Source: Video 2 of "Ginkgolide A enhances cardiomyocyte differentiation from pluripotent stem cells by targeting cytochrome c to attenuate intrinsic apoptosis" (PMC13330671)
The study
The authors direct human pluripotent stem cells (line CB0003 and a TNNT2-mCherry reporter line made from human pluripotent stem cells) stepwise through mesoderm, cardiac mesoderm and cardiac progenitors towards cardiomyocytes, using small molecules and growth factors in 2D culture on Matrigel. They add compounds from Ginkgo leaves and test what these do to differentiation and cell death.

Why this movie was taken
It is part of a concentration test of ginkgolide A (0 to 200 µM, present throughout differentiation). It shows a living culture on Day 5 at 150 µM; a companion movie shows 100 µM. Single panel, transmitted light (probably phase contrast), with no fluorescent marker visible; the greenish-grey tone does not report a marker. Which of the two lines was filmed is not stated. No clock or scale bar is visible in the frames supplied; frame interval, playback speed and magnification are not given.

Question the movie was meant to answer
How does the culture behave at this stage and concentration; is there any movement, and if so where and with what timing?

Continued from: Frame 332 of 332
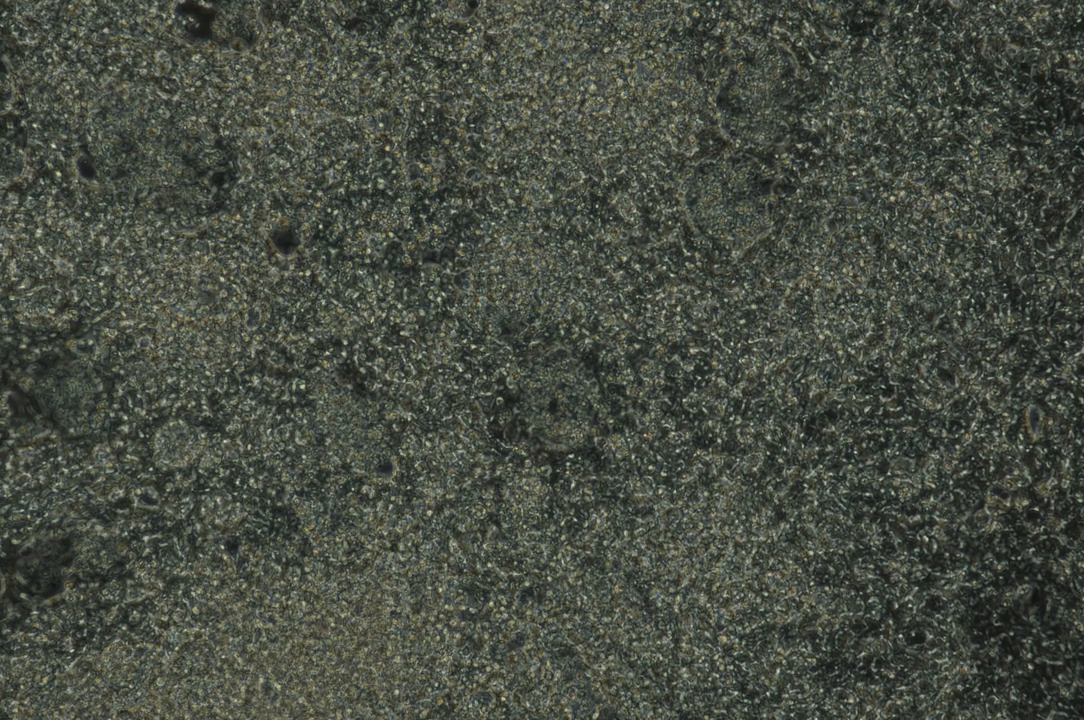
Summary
Timed developmental signals steer pluripotent cells through mesoderm toward cardiac progenitors. Those that become cardiomyocytes build sarcomeres, cycle calcium and couple electrically, and once they shorten together they tug the attached sheet. In other human cultures contraction has been reported from about day 7 (PMC6831300).

On Day 5 in 150 µM ginkgolide A, the cells form an attached, nearly confluent layer that beats rhythmically throughout the recording. Seventeen contractions occur, one every 19.7 frames, with no missed or extra beat and no loss of stroke. Each starts as a fast tug in the looser, elongated cells on the sparser side, crosses the field in about six frames to the packed cells in the far corner, and ends in a slower recoil. The swing is small, about a tenth of a cell's width among the looser cells and much less in the packed areas, so it is easily missed when single frames are compared. At least part of the layer therefore holds working, coupled cardiomyocytes. Passive progenitors may be carried along by them. The recording is too short to judge survival or fate.

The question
The movie answers that the culture moves, and how. Movement is spontaneous, rhythmic contraction over most of the field, strongest in the looser cells and weakest in and around the dark-cored central cluster. Pulls begin at about frames 5, 25, 44, 64, 83, 103, 124, 143, 163, 183, 202, 222, 242, 262, 282, 301 and 321. Cells beside the central cluster and around the rounded cluster follow about four frames later, and the far corner about six. If filming ran at 30 frames per second this is about 90 beats per minute, at 15 about 45; the true rate is not given. The companion culture at 100 µM also beats regularly, about every 29 frames and with smaller movement, but frame rate, magnification and region may differ, so no dose effect can be read from the pair. Without an untreated culture nothing can be attributed to ginkgolide A.

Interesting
First, the beat crosses the sheet in the same order each time, taking about a third of a cycle. A conducted wave from a pacemaker at or beyond the border of the field is my first guess, although contraction order need not match electrical order (PMC7511828). The delay is certain, its cause is not. Calcium or voltage imaging of a wider field would tell.

Second, neighbouring patches shorten and stretch in opposite phase. They probably mix contractile and passive cells, as described in another culture (PMC6203247), and the dense clusters with curved borders may be stiffer condensations or non-cardiac colonies. Matching TNNT2 signal and depth to the movement would separate these.

Third, small bright particles creep across the field in one shared direction. The brightening among the loose cells at about frames 190–300 is part of this drift. They are probably debris or dead cells carried by the medium. Whether they reflect cell death is unknown. A viability dye and cleaved caspase-3 staining across doses, including 0 µM, would show it.

